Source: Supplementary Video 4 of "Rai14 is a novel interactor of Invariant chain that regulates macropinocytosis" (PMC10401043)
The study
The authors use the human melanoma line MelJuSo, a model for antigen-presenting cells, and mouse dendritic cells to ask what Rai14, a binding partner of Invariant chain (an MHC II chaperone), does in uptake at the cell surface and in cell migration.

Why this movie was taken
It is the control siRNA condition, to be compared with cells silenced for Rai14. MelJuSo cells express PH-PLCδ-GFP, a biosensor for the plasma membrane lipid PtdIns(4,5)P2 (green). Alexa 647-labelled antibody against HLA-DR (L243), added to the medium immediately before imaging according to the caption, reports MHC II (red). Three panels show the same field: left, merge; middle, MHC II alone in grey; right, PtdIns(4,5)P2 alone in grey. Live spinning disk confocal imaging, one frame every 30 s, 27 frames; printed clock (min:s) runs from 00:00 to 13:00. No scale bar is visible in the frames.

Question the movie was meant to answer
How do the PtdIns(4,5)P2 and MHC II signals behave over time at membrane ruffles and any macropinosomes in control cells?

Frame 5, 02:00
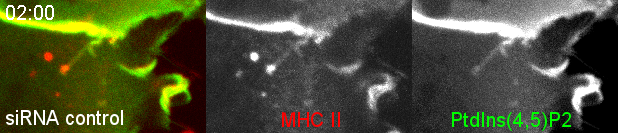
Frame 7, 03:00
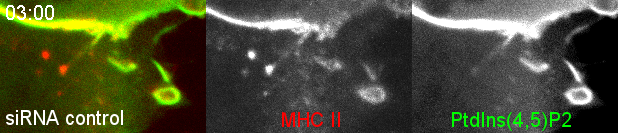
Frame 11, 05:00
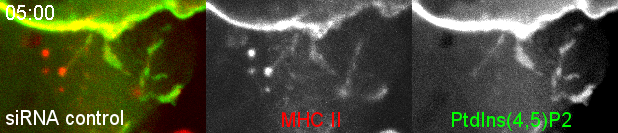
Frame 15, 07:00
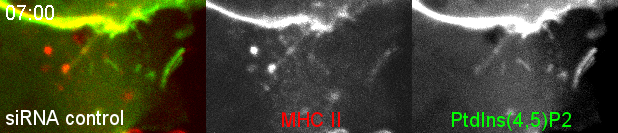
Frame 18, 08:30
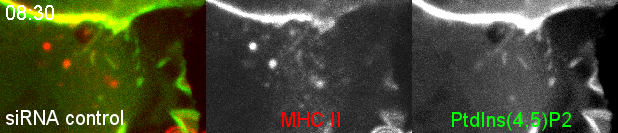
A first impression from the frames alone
One ring loses lipid sensor enrichment while a compact part of its MHC II persists and drifts inward. Frames: the ring keeps a strong lipid rim to frame 8, gathers both markers in a patch facing the cell body in frame 9, is ragged in frame 10, and leaves an MHC II spot without lipid enrichment in frame 11 that is followed to frame 17. Knowledge: PtdIns(4,5)P2 falls when macropinosomes close. Inference: uptake began at one pole of the ring, with most of the membrane returned to the surface or lost from the section. The asymmetry is the unusual part: the product is a small spot, not a vesicle of the ring's size.

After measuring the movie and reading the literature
Membrane ring leaves one small, lipid-stripped spot behind
In one event in one control cell, a membrane ring at the cell edge collapses and leaves a small MHC II spot that no longer binds the plasma-membrane lipid sensor; the simplest reading is a normal small macropinosome, and the authors show this very event in their Figure 4A.

What is untested comes first. Nothing here tests whether the spot is sealed from the medium, there is one optical section, and the event was seen once: one of two rings in this movie, in one cell.

Cells drinking fluid raise ruffles that curl into cups. The lipid PtdIns(4,5)P2 is high in cups and falls when they close. The first reader noted that one ring lost its lipid sensor while a small MHC II spot persisted and moved inward, and inferred one-sided uptake with most membrane returned.

The observation holds. From frame 6 to 9 the ring shrinks slightly and moves towards the cell body. In frames 8-9 its inner pole is brightest in both channels, so folded membrane explains the patch without MHC II sorting. At the MHC II peak, sensor contrast goes from +100 in frame 9 to +58 and then -14 in frame 11, and stays slightly negative to frame 17, while MHC II contrast stays near +50. The loss of enrichment is clear. The slight dip hints at a vesicle displacing cytoplasm, but 3 of 124 shifted tracks are as dark and neither of two labelled endosomes shows a dip.

The spot is about 0.7-1.0 um wide with steady MHC II. It holds about 12% of the frame 6 ring's signal by one measure, but 18-38% of the frame 8 ring's when apertures and background are varied, and about half of the polar signal persists. It moves inward to frame 16 while a reference endosome drifts outward, and nothing was there before.

The best explanation is ordinary closure: a cup rim collapses and a small macropinosome seals on its inner side. That sealing, the one-sided origin and the return of membrane are inferred. The size mismatch is softer than it seemed: the authors' control macropinosomes average about 0.95 um2, and a rim need not match its vesicle. Closure at the base and failed cups are described in Dictyostelium. A larger vesicle leaving the section, rapid shrinkage, or an unrelated endosome remain possible, since frames 10-11 are linked by one jump.

It does not repeat. The second ring leaves no sensor-free spot. In the one Rai14-silenced cell shown, the MHC II spot stays in a sensor-positive shell for 26 minutes, as the paper reports. Videos 2 and 3 lack the sensor.

Figure 4A arrows this same ring and then this same spot, and its legend says the ruffle closes and loses the lipid. What remains new is a rough geometry of one event. Interest is low.

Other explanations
1. A vesicle of full ring size sealed and mostly left the optical section, the spot being its cap; about 12%. For: single section, MHC II in plane falls. Against: spot width and intensity steady for 3 min; ring breaks into ragged sensor-positive pieces in frame 10.
2. A full-size macropinosome formed and shrank or tubulated within 30-60 s; about 8%. For: recycling tubules are known (PMC8325962, abstract only). Against: no sensor-free ring seen; 30 s sampling could miss it.
3. The cup failed and the spot is another endosome or uptake event; about 12%. For: the frame 10-11 jump, the second ring fading without a spot, labelled endosomes from frame 1. Against: no spot there before, intensity and position roughly continue from the pole.
4. Surface aggregate or MHC II-rich surface fold; about 3%. Against: no sensor enrichment, inward movement. Not excluded without a quencher.
Drift, bleaching, channel shift and panel scaling do not explain it.

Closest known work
Nearest: PMC10401043 (opened, source), the same event in Fig. 4A. Left as new: only a rough geometry and MHC II measurement of that one event.
PMC7614961 (opened; Dictyostelium light-sheet): cups close at lip or base, a base closure can be followed by a lip closure, cups can fail or constrict without closing; cites vesicles from the base of ruffles in macrophages. Same: one cup can yield a vesicle at its inner end while the rim stays active. Differs: amoeba, PIP3 marker, 3D, no MHC II.
PMC4179697 (opened; review): PLC-PH sensor rises in ruffles and cups, PI(4,5)P2 decreases on closure, many ruffles recede. Same lipid course; no MHC II.
PMC8355319 (opened; macrophage lattice light sheet): with PI3K inhibited, apparently closed spheres collapse back to the surface. Bears on membrane return; no PtdIns(4,5)P2 sensor or MHC II in the passages read.
PMC4310286 was opened but my search words matched nothing. PMC8325962: abstract only.

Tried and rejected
Pre-existing spot: none. Stage drift: rejected, a reference endosome moves the other way. Channel shift: 0.2 px or less. Bleaching: spot steady. MHC II sorting at the pole: not supported, patch also sensor-rich.
Went against my reading: the sensor dip is not decisive (3 of 124 shifted tracks as low; 0 of 7 other times on the same path; 0 of 2 reference endosomes dip). The MHC II budget shifts about twofold with aperture and background, and about half of the polar signal persists, so 'most was lost' holds only for the whole ring in plane. Second ring: MHC II fades into a broad sensor-positive sheet. Track reverses by about 5 px in frame 17.
Positive controls: dark vacuole detected as a hole (-49 to -75); Video 5 sensor shell found at frame 53 (188 against 67 in cytosol). Videos 2 and 3 inspected, no lipid sensor.

